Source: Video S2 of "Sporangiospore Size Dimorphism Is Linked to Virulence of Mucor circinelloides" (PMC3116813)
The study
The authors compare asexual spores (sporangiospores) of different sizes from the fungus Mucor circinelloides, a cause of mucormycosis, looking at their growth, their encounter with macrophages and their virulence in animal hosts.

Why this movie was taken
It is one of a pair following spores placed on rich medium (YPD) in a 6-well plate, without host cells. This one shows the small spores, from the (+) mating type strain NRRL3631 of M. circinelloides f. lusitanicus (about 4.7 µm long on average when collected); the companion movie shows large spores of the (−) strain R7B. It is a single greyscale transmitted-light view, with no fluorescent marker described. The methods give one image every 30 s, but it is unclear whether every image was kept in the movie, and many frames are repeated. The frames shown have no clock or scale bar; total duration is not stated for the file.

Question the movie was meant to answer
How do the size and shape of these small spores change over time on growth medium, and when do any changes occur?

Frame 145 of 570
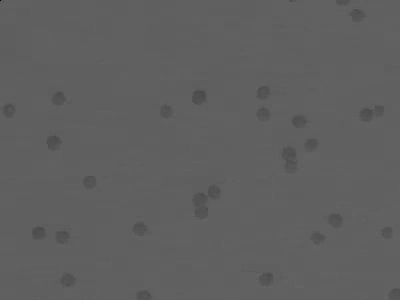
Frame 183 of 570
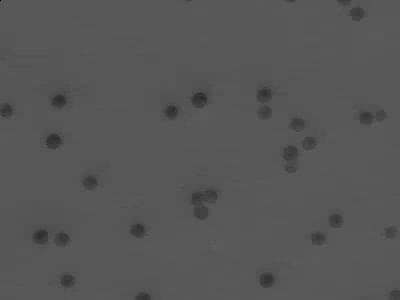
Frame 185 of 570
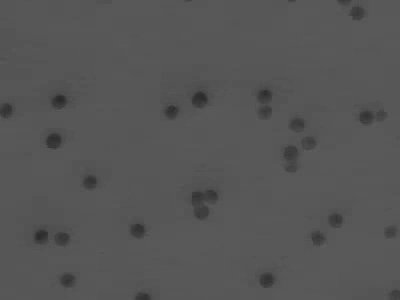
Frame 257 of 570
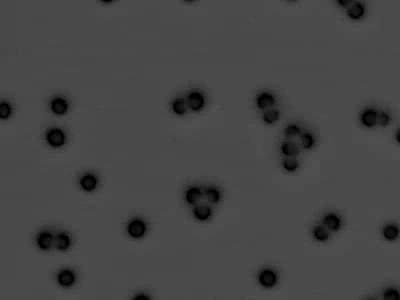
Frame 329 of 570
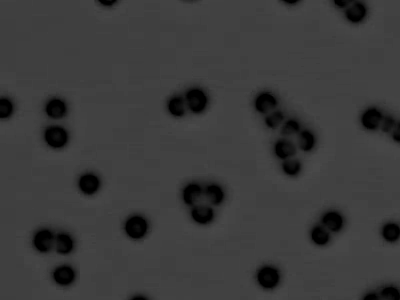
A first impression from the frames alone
Neighbouring spores close visible gaps: some drift slowly then snap together, others approach steadily over a long period. Frames: spores starting up to roughly a spore width or more apart converge along different axes and at different times. The lower-left pair hardly moves from frame 163 to 185 and has closed by 195. The lower-right pair closes between 195 and 211, and the doublet between 211 and 244. The loose lower-left spore jumps onto its pair between about 329 and 358. The vertical pair approaches steadily from early in the movie until contact. Contacts mostly persist, while well-isolated spores hardly shift. Knowledge: Brownian motion should also separate neighbours, and direct surface adhesion acts over much shorter distances. Inference: a longer-range pull may exist, such as an extracellular polymer tether or fluid flow driven by solute gradients around feeding spores. Shared depressions in the well bottom could mimic it.

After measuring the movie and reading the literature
Neighbouring spores slide together as dark halos appear
In one movie, 12 of 13 pairs of nearby, separated fungal spores moved closer over about 45 minutes, fastest while dark halos were forming around spores; surface tension in a thin liquid film is the most likely cause, but it was not tested.

The cause of the movement could not be tested: there are no killed spores, beads or film-depth measurements, and no calls remain. What follows separates what is seen from what is inferred.

Seen. Small Mucor spores on rich medium swell for hours before germinating. In this one field, 12 of 13 separated pairs within 45 px moved closer between frames 151 and 241 (about 75 to 120 minutes, by matching Fig 2B), by 8.5 px on average. Shuffling the displacements among spores gives +0.7 +/- 2.0 px, and 0 of 5000 shuffles matched. The same test on frames 76-151 finds no net approach. The pairs share spores, and the per-spore count is softer: 15 of 17 spores with a close neighbour moved towards it, 10 of 17 mainly so; without one, 4 of 8 did.

The first account needs correcting. The vertical pair waits at 44 px until about frame 151. Most closures take 30 frames or more, but the loose lower-left spore closes its last 7 px within one compression interval. Two of 8 fitted pairs approach at constant speed. One touching pair later parts.

Closing is fastest at frames 181-196, while a dark halo forms round the 3 isolated spores measured, from 0.6% at frame 151 to 22% at frame 211. Fig 2B shows the halo too.

Inferred. I favour capillary attraction: spores break a shallow liquid surface, and overlapping menisci draw neighbours together. The nearest paper opened shows this force on synthetic particles in drying films (PMC11653679). I put it at about 60%, because several measurements count against it. A weak approach starts at frames 136-151, before the halo is measurable. Approach then fades while the halo value rises, though growing spores contaminate the late value. Spore centres darken too, so focus may contribute. No force law emerged.

Video S1 gives one compatible case in 4 movies opened: a loose spore, until then shifting about 14 px in step with another isolated spore, moves 45 px to a germling as shading spreads. Hyphae confuse it, and two spores joined that movie's other germling before the shading. The macrophage movies are no test.

Feeding-driven flow, tethers and local depressions remain possible. The source passages read mention only swelling and germ-tube timing. Spore clumping in liquid is known in Aspergillus. What remains new is modest: tracked gap closing between swelling Mucor spores in one field. Grouping in such movies need not be biological.

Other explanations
Shares are judgements, not computed values; about 3% is left for other causes.

Solute-gradient (diffusiophoretic) flow around feeding spores (about 12%). For: long range, and approach begins before the halo. Against: swelling continues after f240 while approach nearly stops. Untested.

Secreted tether or adhesin (about 10%). For: most contacts persist. Against: does not predict a shared start; the paper shows small spores smooth by SEM at collection (text), which says nothing about swollen ones; 2-20 parts again. Untested.

Convection, tilt or shared depressions (about 10%). For: a slow background drift exists. Against: 12 of 13 pairs close on different axes within one window. The shuffle keeps the set of displacements but cannot exclude many small local depressions. Untested.

Defocus or tracking artefact (about 4%). Against: centre distances fall 8-20 px while pairs beyond 90 px change by about -0.9 px on average over f181-241. This rejects defocus as the cause of the movement, not as a cause of part of the halo.

Random walk plus sticking (about 1%). Against: 12 of 13 pairs and 0 of 5000 shuffles.

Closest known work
Nearest opened: PMC11653679 (passages), micron-scale synthetic microgels in a drying water film, moved together by immersion capillary force unless they adhere. Same: the proposed physics. Differs: not living, swelling spores; there the film was measured, here it was not. What is left as new is only the tracked approach of 12 of 13 near pairs of swelling Mucor spores, timed against a halo; the shared mechanism is inferred.

PMC5889402 (passages): overlapping interface dimples give long-range capillary attraction. Differs: nanospheres on a trough, electrostatic cause.

PMC9973262 (passages): Aspergillus niger conidia aggregate in liquid culture, attributed to hydrophobic surfaces. Same: spores clump. Differs: no tracked approach across gaps in the passages read.

PMC4784744 (passages): Rhizopus delemar spores swell and float in acidic medium; spores in acidified water did not swell, germinate or aggregate. Same: swelling linked with aggregation. Differs: no tracked approach in the passages read.

PMC8004620 and PMC6718406 (search abstracts only): general 'Cheerios effect'.

Ten searches found no report in mucoromycete spores; they cover titles and abstracts of open papers only.

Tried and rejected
Simple blob linking broke up once spores became rings, so joint disc fitting replaced it. A duplicate disc in the trio (30) was removed. Backward fits before about f60 jump (6-21: 36.9 then 17.8 px) and were not used. Force-law fits were inconclusive. The per-spore test is weaker than the pair test: 15 of 17 towards, 10 of 17 mainly towards. Template tracking in Video S1 lost the 'single' spore after f221 (match 0.5); only the loose spore is used. No two successive frames are identical. All 40 calls are used, so nothing was re-measured for this revision.

